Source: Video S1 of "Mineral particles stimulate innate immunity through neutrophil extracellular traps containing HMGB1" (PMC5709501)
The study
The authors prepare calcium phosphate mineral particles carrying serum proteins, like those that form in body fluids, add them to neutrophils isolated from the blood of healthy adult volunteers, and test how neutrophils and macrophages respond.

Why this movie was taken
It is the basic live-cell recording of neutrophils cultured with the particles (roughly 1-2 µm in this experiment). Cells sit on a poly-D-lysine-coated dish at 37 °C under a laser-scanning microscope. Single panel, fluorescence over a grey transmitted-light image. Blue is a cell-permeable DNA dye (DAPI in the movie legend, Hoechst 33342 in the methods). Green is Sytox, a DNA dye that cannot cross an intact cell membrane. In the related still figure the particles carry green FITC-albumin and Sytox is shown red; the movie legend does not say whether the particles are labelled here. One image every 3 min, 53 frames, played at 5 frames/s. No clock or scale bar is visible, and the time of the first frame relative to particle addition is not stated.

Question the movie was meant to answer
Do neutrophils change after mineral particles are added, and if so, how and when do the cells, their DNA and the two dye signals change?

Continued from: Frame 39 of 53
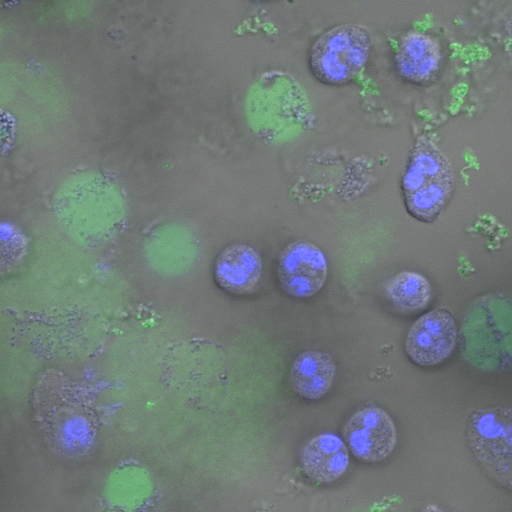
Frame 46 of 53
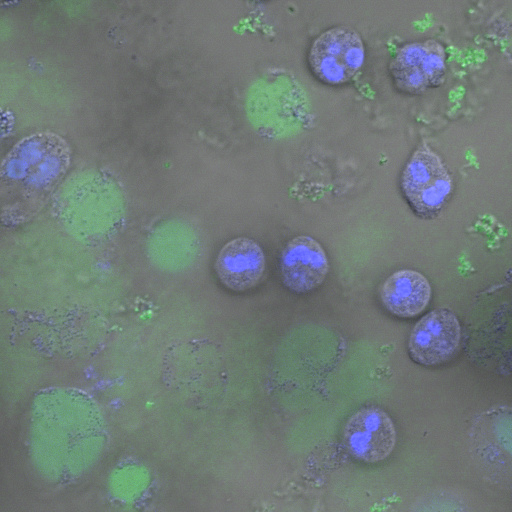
Neutrophil lysis is accelerating, with four more cells losing their barriers in about 20 min. In the cell below centre the steps separate clearly: it turned knobbly again, rounded as its lobes dimmed, and within 6 min both dyes filled a swollen body. Sytox then stayed confined for several minutes before spilling out within 3 min. Chromatin thus expanded inside the cell first, and a second failure, probably of the remaining cell envelope, freed it. That cell's earlier smoothing was not recovery.

The right-hand trio's dead cell released its DNA similarly, whereas the lower-left partner's chromatin, now Sytox-filled, is still enclosed. At the lower right edge the order differs: the cell body paled and Sytox entered lobes that stayed separate for several minutes, so even late deaths do not all begin with nuclear loosening. One of the touching lower pair went from lobed to granular debris within 9 min, yet its partner remains intact.

Several victims touched little visible mineral, while cells beside marked clumps survive, so visible contact predicts death poorly; earlier uptake or soluble signals could explain this. The trio's upper cell has distinct lobes again, so its haze was focus. The left-edge cell crawled in, then abruptly broadened with dimming lobes, probably the next to lyse.

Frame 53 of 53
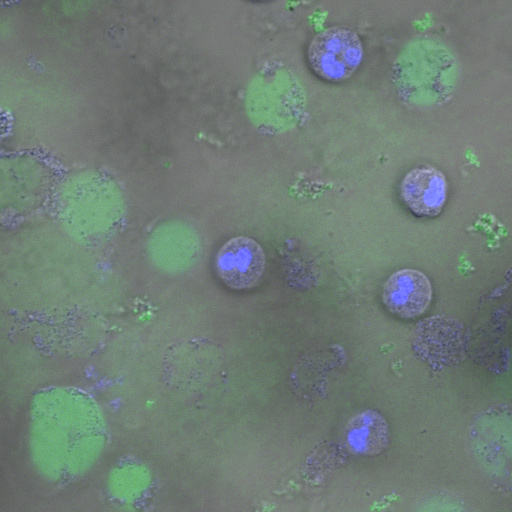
Neutrophil lysis has continued to the end of the recording, leaving five intact, Sytox-excluding cells in view. The left-edge cell ruptured as predicted, carrying a haze of both dyes before Sytox filled it. The right cell of the central pair swelled with its lobes still visible, then within 3 min became granular residue beside a Sytox cloud about two cell diameters across, which thinned to haze. Its chromatin probably loosened and escaped almost together.

The knobbly cell among marked clumps instead kept its swollen chromatin enclosed, so survival beside mineral was temporary there. Most clumps around it vanished as it lysed, perhaps swept away or caught in moving DNA. The trio's lower cell kept its lobes until the last 3 min, then left granules without an obvious Sytox cloud, its DNA perhaps dispersed or out of focus. The pointed cell at the right, beneath the marked clumps, rounded, blebbed and smoothed again, but that may not be recovery.

Over about 2.5 h, nuclear loosening preceded or accompanied Sytox filling in most later deaths, resembling lytic NET formation; without particle-free cells, this movie alone cannot prove that mineral caused it.

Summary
Neutrophils crawl by actin-driven protrusion and actomyosin contraction, with their segmented nuclei deforming as they move and their polarity reversing within minutes. At first all were intact, and after mineral appeared around 3 min they kept probing and leaving clumps. The first cell admitted Sytox at 18 min, while its lobes were still compact; its chromatin then unpacked by 36-42 min, was held inside the remnant until about 84 min, and then partly leaked. At 51-66 min two more cells paled inside balloon-like outlines and admitted Sytox into lobes that had dimmed but not enlarged. From about 84 min most dying cells followed another order: they rounded or swelled, their lobes blurred or enlarged, then Sytox filled expanding chromatin. This suggests that in these cells the nucleus loosened before or as the plasma membrane failed. Some cells released DNA within 3 min as clouds wider than a cell (first at 57 min), which faded as they spread. Others kept it enclosed. Deaths were staggered and continued throughout, leaving granular residues, swollen remnants and five Sytox-excluding cells at 156 min. These survivors are round and several have less separated lobes, so they may not be healthy.

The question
Yes, the neutrophils changed: most went from motile, lobed cells to lysed cells with decondensed DNA, one by one from 18 min. Permeant-dye signal stayed in compact nuclei, then fell as Sytox rose, probably through dilution and dye competition. Frames 1-6 show intact cells, 7-15 early lysis and confined unpacking, 18-26 ballooning and the first DNA clouds, 29-39 nuclear loosening, burst and DNA reaching mineral, and 39-53 faster loss. The movie answers how and when clearly for these cells, but only partly whether mineral caused it. It has no particle-free control, uptake was never proven, and exposure time is uncertain. Elsewhere, calcium phosphate crystals killed neutrophils by necrosis with NET-like DNA release [PMC5670218], so a mineral effect is plausible. The swelling and release resemble lytic NET formation, but no NET protein is marked.

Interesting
Death took two orders. Early cells admitted Sytox into compact lobes, whereas most later cells loosened their nuclei first or at the same time; one late cell at the lower right edge again took up Sytox in separate lobes, so the split is not strictly by time. The first order could be direct membrane damage or necroptosis, which blockers of RIPK1 and MLKL implicated for several particles [PMC5670218]; the second could be a NET-like programme. I am moderately sure of the order at 3 min resolution, unsure of the mechanism. Markers for the nuclear envelope and plasma membrane, with MLKL, PAD4 or elastase inhibitors, would test it.

DNA release seems to need a second failure. The first remnant held swollen chromatin for over 40 min before leaking about 30% of its Sytox signal, while the cell below centre held it for minutes, then spilled it. In neutrophils stimulated with PMA, chromatin fills the cell and its swelling pressure later breaks the membrane [PMC6138659], which would fit the second case. I am fairly sure of the delay; labelled membrane and actin, with DNase added outside, would test the barrier.

Mineral clumps gained Sytox signal when DNA reached them (frames 22-23 and 29). The clearest case is the clump at the top, unmarked until the first remnant's plume covered it and strongly marked from then on for at least half an hour. Particles probably adsorb released DNA, perhaps concentrating it. I am confident of the coincidence and fairly confident of adsorption, though the particle label is unstated. Unlabelled particles, purified DNA and DNase would test this.

